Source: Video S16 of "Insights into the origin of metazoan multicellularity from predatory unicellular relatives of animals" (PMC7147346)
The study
The authors describe the cell structure, behaviour and life cycle of three newly isolated freshwater unicellular holozoans, Syssomonas multiformis, Pigoraptor vietnamica and Pigoraptor chileana, using light and electron microscopy.

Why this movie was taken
It is part of the basic light-microscopy description of live P. chileana (clone Opistho-2, from sediment of a temporary water body in Tierra del Fuego, Chile). Clonal cultures were kept with the bodonid flagellate Parabodo caudatus and the bacterium Pseudomonas fluorescens, so these may also be in view; live observations were made at 22 °C. Flagellated P. chileana cells are roundish, 6–14 µm across, with one flagellum 8–16 µm long. Single panel, transmitted light, no stain or fluorescent marker; the methods give differential interference contrast with a 63× water-immersion objective and an analogue video camera. No clock or scale bar is visible in the two frames supplied; frame interval and playback speed are not stated. Many frames are repeats (about 447 distinct of 1785).

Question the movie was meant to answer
How are the cells arranged relative to one another, and does this arrangement change during the recording?

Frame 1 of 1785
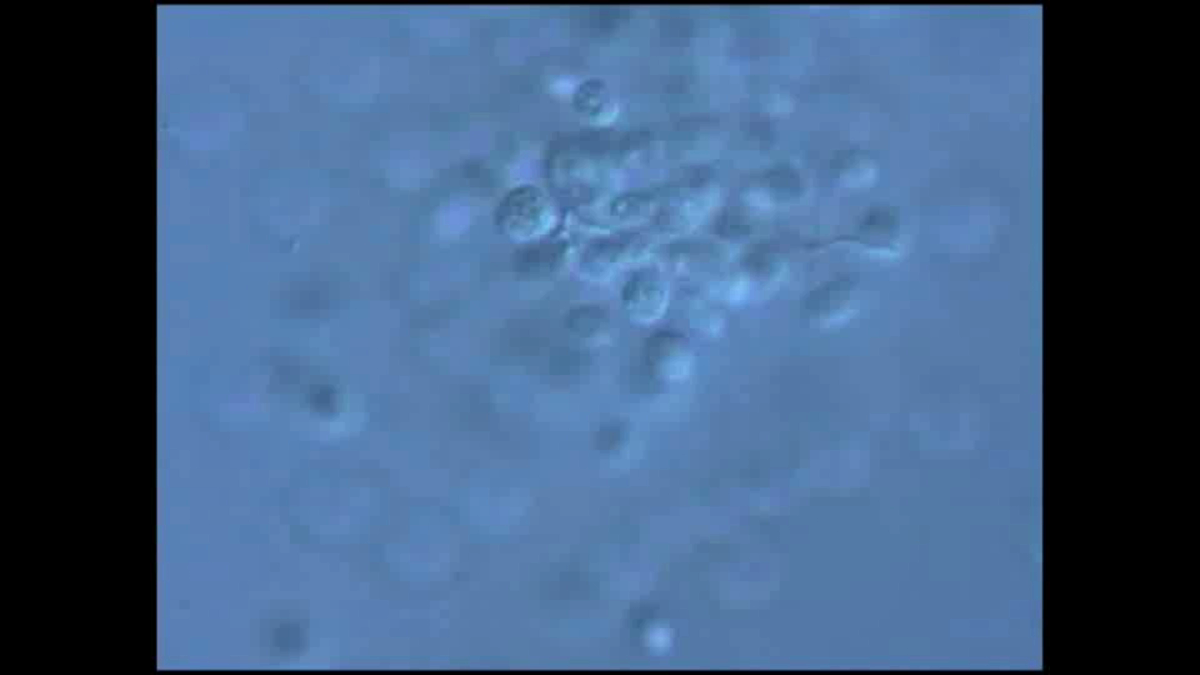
Pigoraptor chileana cells are gathered here in a loose, three-dimensional cluster, with other cells scattered around it. Each is a free-living predator that, in published work, swims with a single flagellum, engulfs other protists such as the bodonid *Parabodo*, and can gather into easily broken aggregates that sometimes feed together. Because these protists are close relatives of animals, how separate cells come to stay together bears on the origins of multicellularity; the movie asks whether they hold fixed positions or keep rearranging.

At this moment the centre is crowded with rounded and somewhat elongated cells, whereas cells at the edge are more widely spaced. Many lie above or below the focal plane, so overlap does not prove contact. The sharpest cells have granular cytoplasm, probably containing food vacuoles and reserves. A thin, wavy thread runs from beside one outlying cell toward the cluster. It could be that cell's flagellum, a filopodium or a strand of debris; a single frame does not show that it belongs to the cell.

The packing is irregular, with no common envelope visible, which fits a loose aggregation better than an ordered colony. A single frame cannot tell whether the cells adhere, have converged on food or are daughters that stayed together; some smaller bodies may be prey.

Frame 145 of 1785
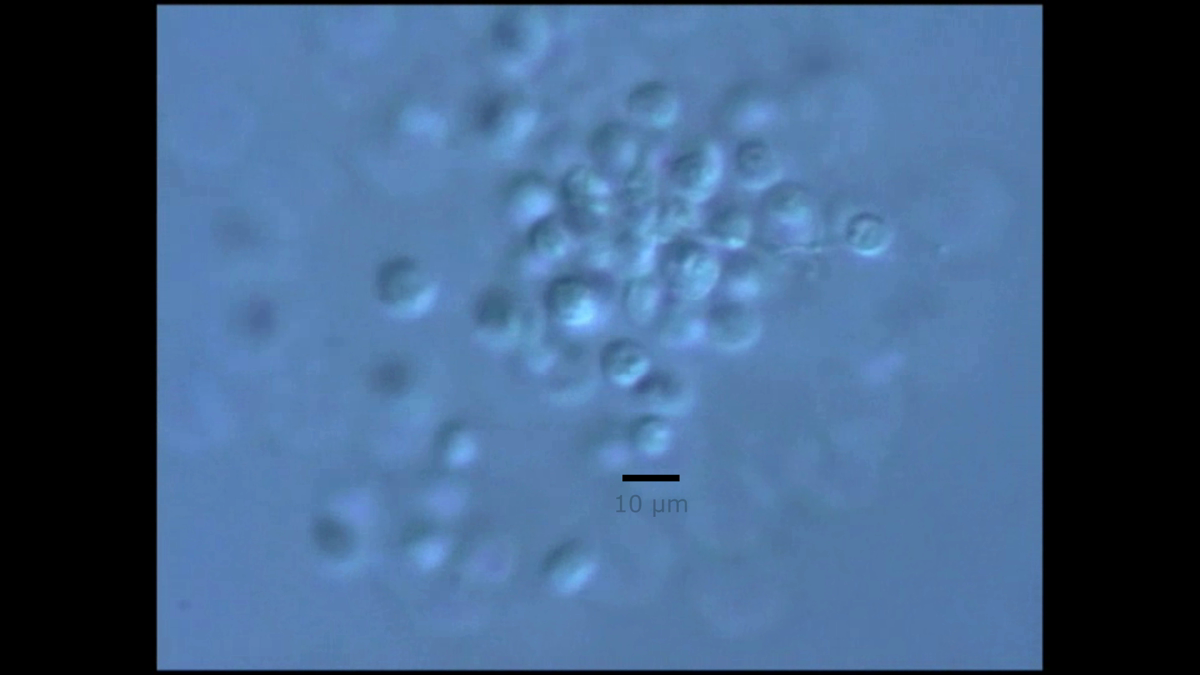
The aggregate persists while its members change places, so it behaves as a loose, dynamic gathering rather than a colony with fixed neighbours. At first a large granular cell holds its place at the cluster's edge while the cells around it shift. Later that position is lost, and the core becomes a more distinct group of rounded cells. Scattered outer cells also change position, probably by flagellar swimming plus some drift. Cells passing through the focal plane make gains and losses hard to count.

Against the scale bar, well-focused cells are roughly 7–10 µm, fitting *Pigoraptor*. The thin thread is now seen to fork, and it keeps its place and shape while the cells beside it are exchanged: another cell appears beside it early on, and by the end a sharp cell sits at its outer end. A beating flagellum would not branch or stay so still, so this is more likely a fixed strand of debris or bacterial filaments, although a branched filopodium is possible. Cells may hold to it, but neither attachment nor shared feeding is visible.

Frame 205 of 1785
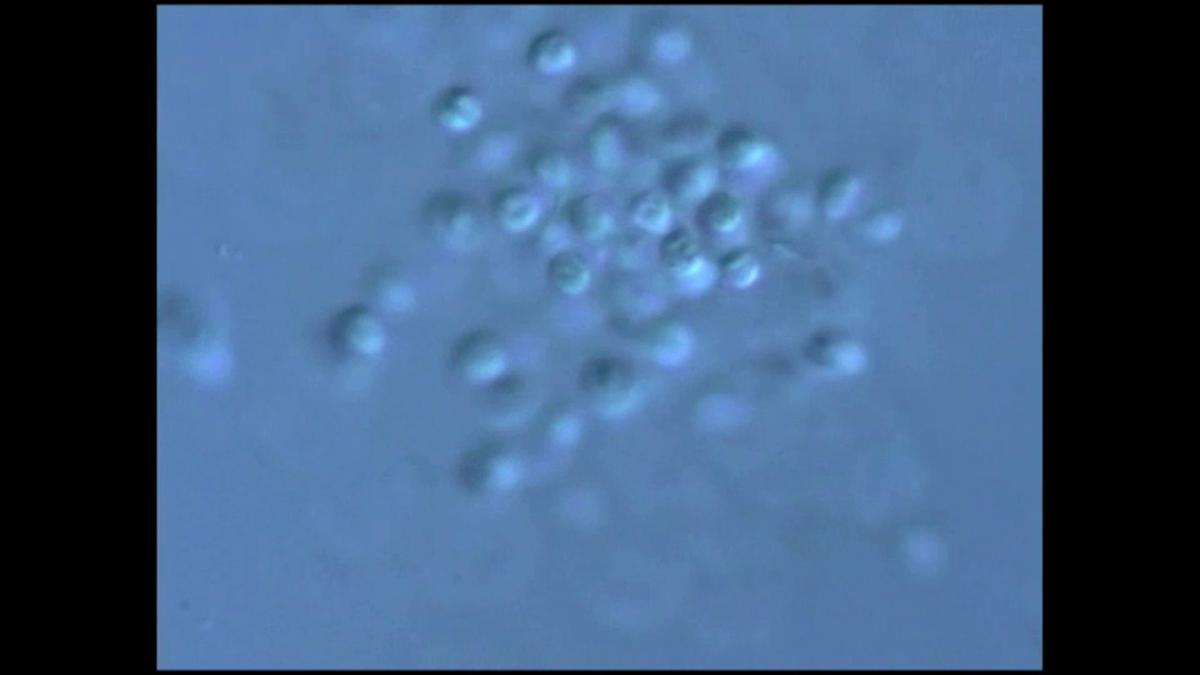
The aggregate loosens unevenly: a small group of core cells beside the thin thread largely keeps its arrangement, while surrounding cells move several cell diameters and open wider gaps. A granular cell near the thread's inner end shifts by less than about one cell diameter, and several neighbours also stay close by. This refines my earlier picture of general place-changing, since some neighbours remain together. Because these cells hold nearly still as others move in different directions, uniform drift cannot explain the spreading, though a small change of focal level may exaggerate the gaps. Flagellar swimming of unattached cells is the likely cause, with local currents possibly contributing; the stationary cells may adhere to each other, the substrate or debris.

The outlying cell at the thread's outer end keeps almost the same position but goes out of focus, while another cell arrives beside it. The thread blurs too, leaving only a short segment visible by the core, so whether core cells hold to it cannot be seen here.

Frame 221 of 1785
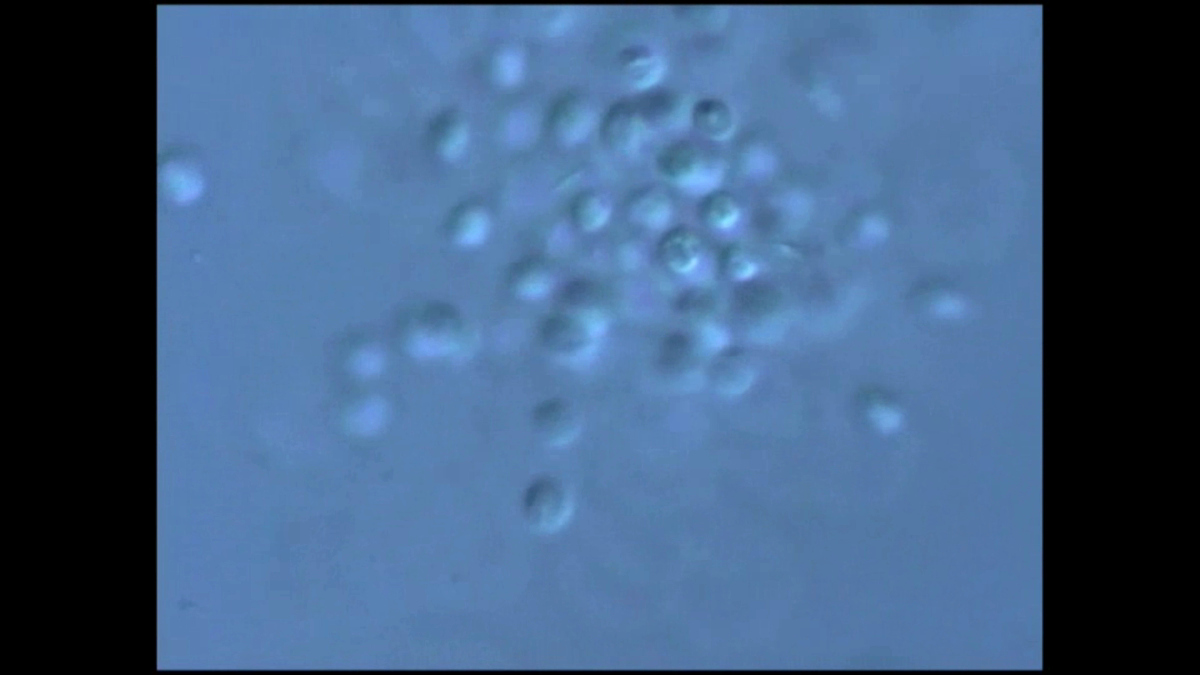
The aggregate keeps a nearly stationary core while its outer cells continue to be exchanged. The granular cell, the small cell by the thread and about three neighbours hold their places to within roughly a cell diameter, so their arrangement has now outlasted several reshufflings around them. Membership is not fixed: one cell on the core's far side from the thread elongates slightly and moves away, and later a second neighbour shifts outward and blurs. Other cells sweep in beneath the core and refill gaps there. A brief crescent shape is probably a fast-moving cell smeared by the camera rather than fusion, since separate rounded cells follow.

The first thread stays put as the core's surroundings change, and a second short one becomes visible near where the departing cell had been. Such stillness suits a fixed strand or an attached filopodium better than a beating flagellum. Adhesion, perhaps to substrate, could hold the core while unattached cells swim, but neither thread's anchorage can be traced.

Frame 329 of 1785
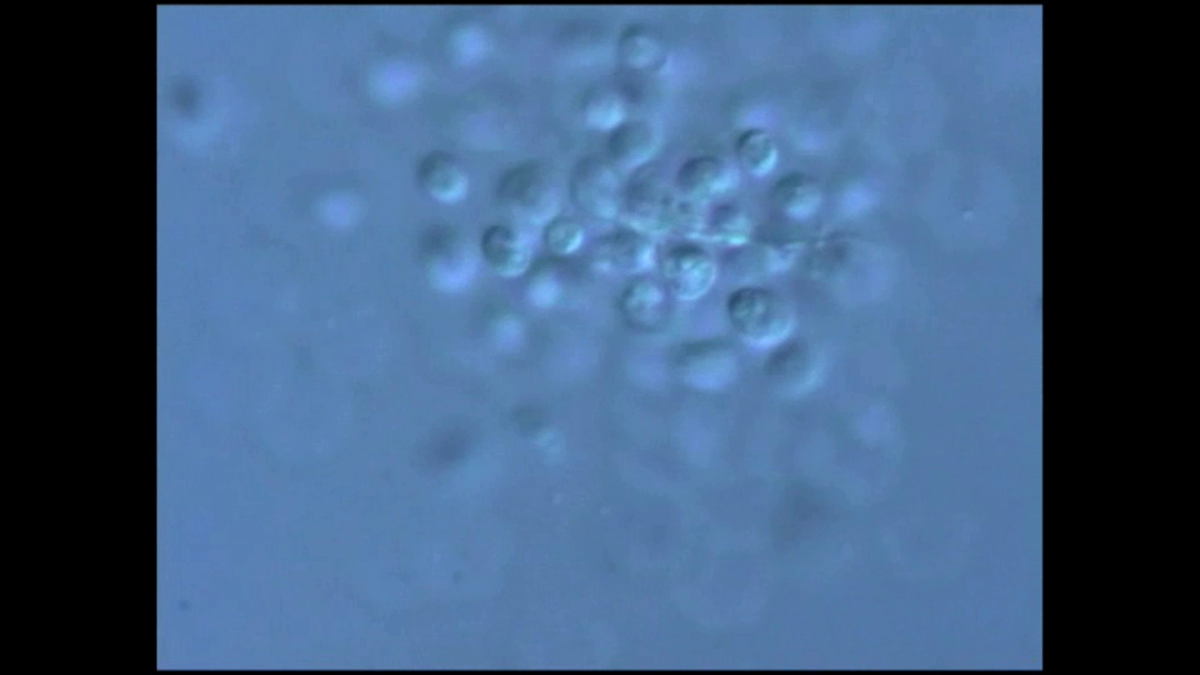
The core holds on while its outer population thins and then refills, so the aggregate turns over without dispersing. First only a handful of sharp cells remain around the granular cell; then cells collect again, first on the side away from the thread. Because the focal level also seems to shift, some "arrivals" may be cells coming into view, and the granular cell's identity is uncertain across that step. Afterwards it, a cell across the thread and a small cell farther out keep their spacing while others keep moving, which again points to anchorage.

The thread is now much clearer, running about 30 µm (three to four cell diameters) from within the core to beyond its edge. That exceeds the 8–16 µm flagellum and shows that the strand reaches in among the core cells, so debris or bacterial filaments, or filopodia in line, fit best. Small granules lie at its inner end between cells. Possibly cells hold to this material or feed on it, but no uptake is visible.

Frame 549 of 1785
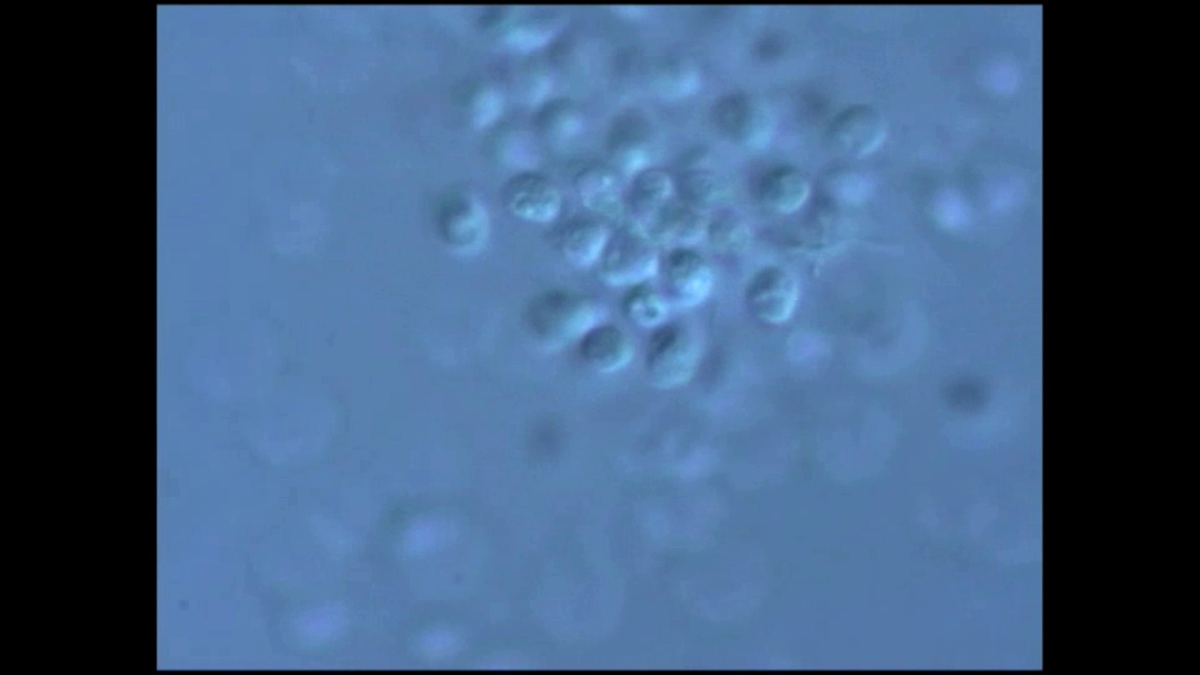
The core has gained members and now behaves as a fixed patch in a moving crowd. Early in the interval, cells settle or come into focus on the side away from the long thread. From then on about eight to ten cells, including the granular cell and the small cell beside it, keep nearly the same neighbours. Around them, the outer population closes in, thins, trails off to one side and gathers again. One granular cell at the core's edge fades and a similar one later occupies its place, so even edge positions may be vacated and refilled.

Such contrasting mobility suggests that core cells adhere to each other or to a shared substrate while outer ones swim, but contacts are unresolved. No division, fusion or engulfment is evident.

The long thread stays put as cells pass, with its fork still in the same place and no cell at its tip. Its independence from any one outlying cell strengthens the reading of a fixed strand of debris or bacterial filaments, with a branched filopodium less likely. Fine lines also run between core cells, possibly similar threads.

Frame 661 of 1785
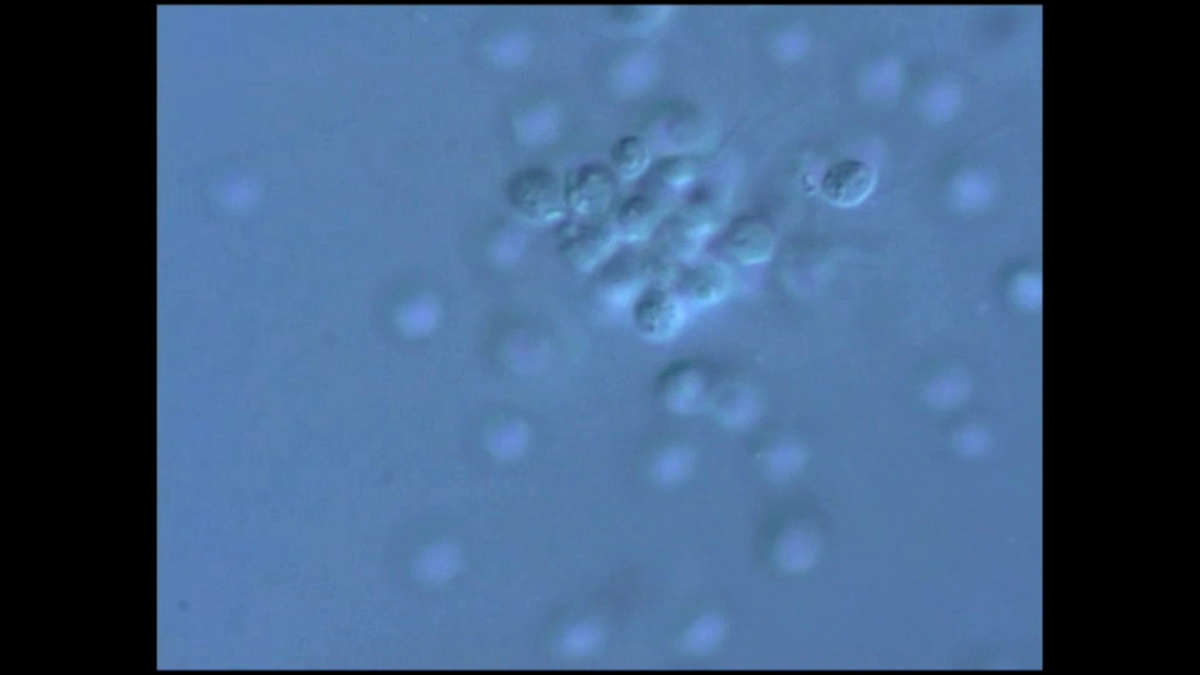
The core keeps its arrangement through most of this interval while its loose neighbours leave. About nine cells, including the small one at the tip of the group, hold their places, whereas three cells just beyond that small cell soon move off and the outer crowd spreads out. The held cells form two rows flanking the fine strand material, which continues into the long thread. That pattern strengthens the idea that cells are stuck to a shared strand, whether filopodia or debris, though contacts remain unresolved.

At the end one scene fades into another, recorded after an unstated gap and at another focal level, so the compact group of about a dozen cells now seen is neither contraction nor simple refocusing. The swimming crowd has given way to widely spaced, blurred cells lying on one side of the focal plane. Part of that change is focus, but many swimmers have probably also left. One sharp granular cell now lies apart from the core, with small granules beside it, possibly bacteria or debris; when it arrived is unseen, and no uptake is visible.

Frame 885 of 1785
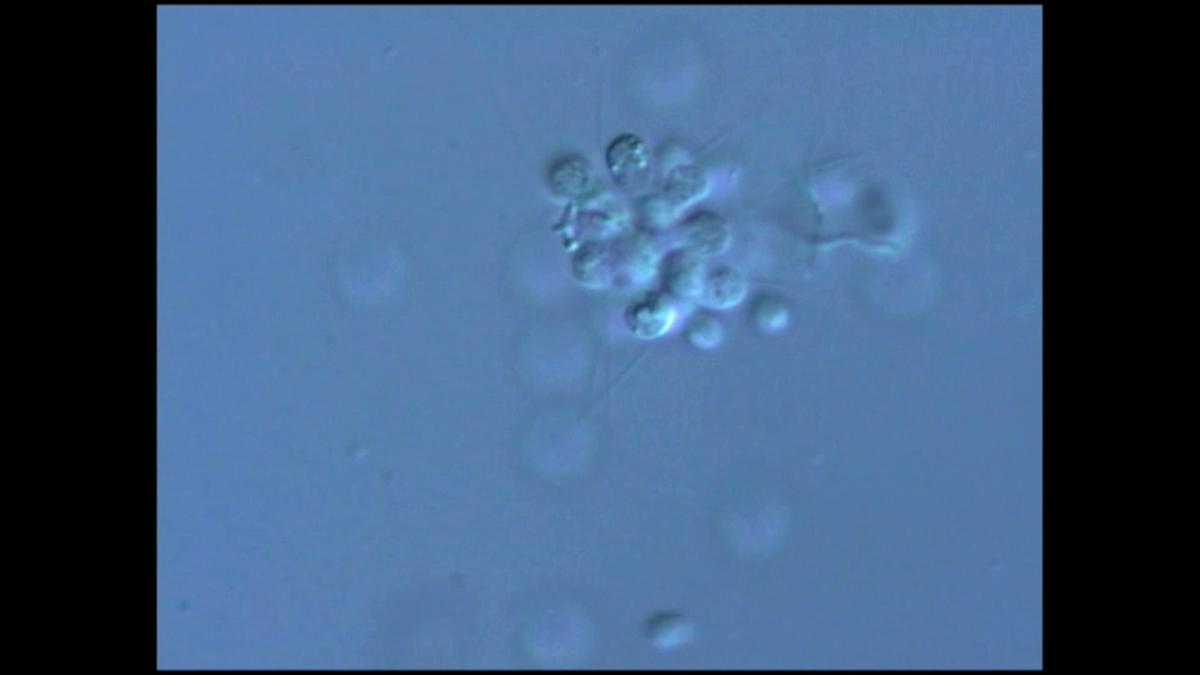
The core holds together while single swimmers visit and leave. Until late on, its main cells keep their neighbours; a pair of sharp cells appears beside it and is soon gone, and others later pass between the core and the lone granular cell, which stays put. Many blurred outer cells stay in place as well, so they have probably settled at another level, and only a smaller motile population moves among them. The crowd that swam around the core before the break in the recording is largely gone, which suggests that most unattached cells left during that gap.

Late in the interval the scene again fades into a later one, after an unstated gap. Fewer outer cells are then seen. The few that remain are more blurred, so the focal level has moved too, and fading cannot be separated from dispersal. The core still counts about a dozen cells, but the lone granular cell is gone, leaving bare the arm of the forked strand beside which it had sat.

Straight, fine threads now extend from several sides of the core, some reaching about 20 µm. That is longer than the 8–16 µm flagellum and favours filopodia, which could help anchor the cells, although their origins and attachments are unresolved. Short, rod-like bodies at one edge may be bacteria.

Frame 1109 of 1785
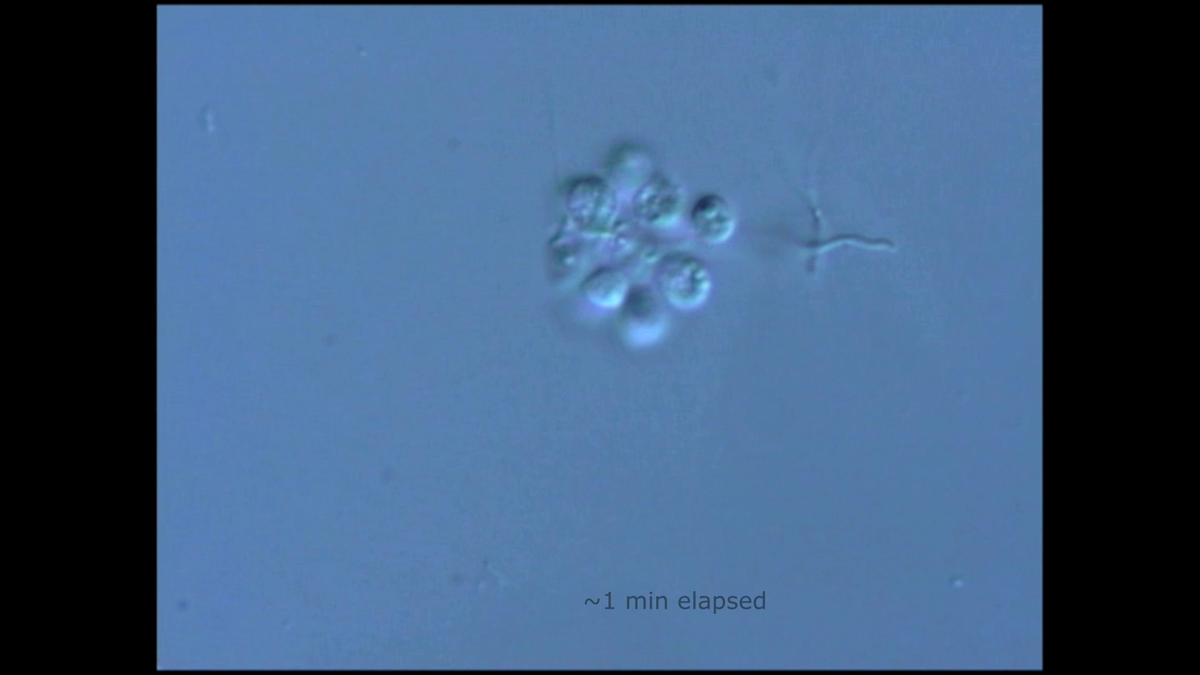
The core holds its arrangement while a few swimmers visit without joining. For most of the interval about a dozen cells keep the same neighbours. One granular cell appears at the core's edge, another between the core and the forked strand, and a third blurred one lingers at the core's margin, but all are soon gone, so proximity alone does not recruit a cell. One core cell tapers toward its neighbours, possibly stretched at an attachment, though overlap could give the same shape. The straight, fine threads persist alongside, which is compatible with anchoring filopodia.

The scene then fades into one captioned "~1 min elapsed", and the core is smaller, a ring of roughly eight or nine cells. The forked strand is about equally sharp before and after, so focus alone does not account for the missing cells; several have probably detached during that minute. Nearly all the blurred outer cells and most of the fine threads are gone from view as well, as expected if the threads belonged to cells that left. The remaining cells surround granular, thread-like material, supporting a shared point of adhesion or perhaps food, but no uptake is visible. The forked strand keeps its shape, so it is probably debris or bacterial filaments.

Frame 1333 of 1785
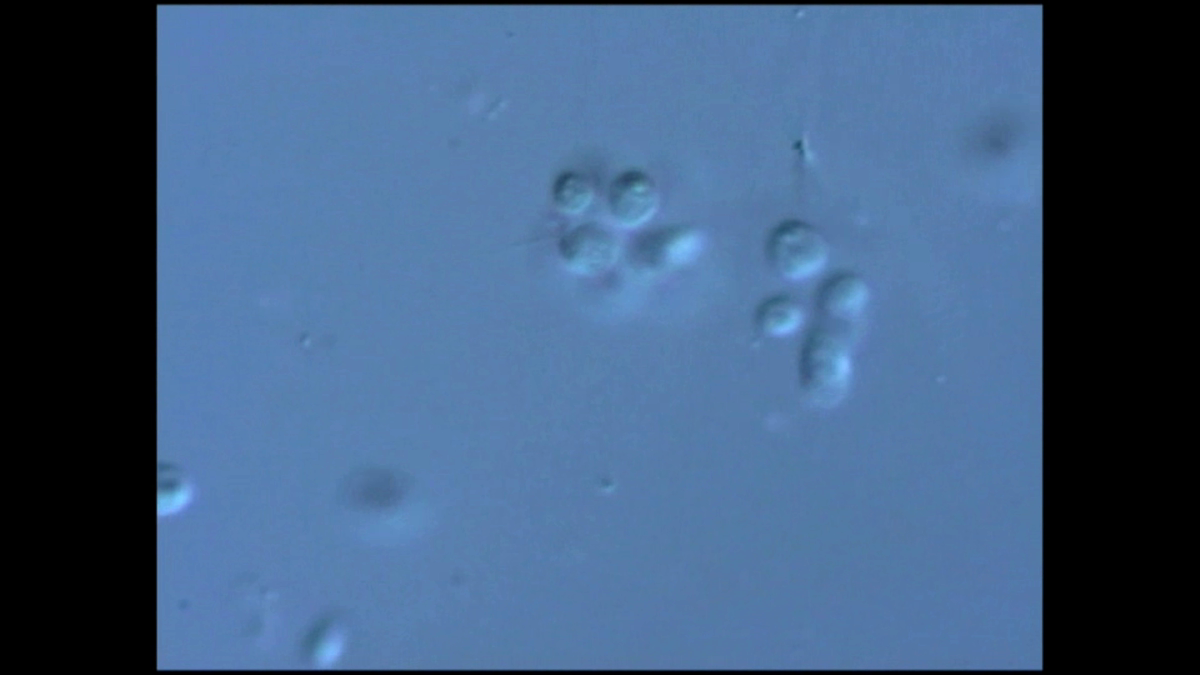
The aggregate now splits: a cluster of five or six cells peels away from the core and moves off as a unit. A granular cell at the core's edge first slides outward by about 10 µm, while blurred companions collect beside it just beyond the core; one passing swimmer skirts them and leaves. These cells then form a short chain still touching the core, with the granular cell at its tip. A gap opens, and the cluster swings round the core at a distance of a few cell diameters until it lies beside the upright arm of the forked strand. Its members change arrangement on the way but stay together, so they are probably held by weak cell–cell adhesion and carried by flagellar beating, although a shared current could also move them.

Four core cells keep nearly the same spacing late on, which again suggests anchorage; the core's apparent shrinkage is partly a focus change. As focus changed, a strand was seen running from among the core cells out to the forked piece, which confirms one continuous strand and strengthens the idea that the core is attached to it. The forked strand was present before the cluster arrived, so those cells did not make it.

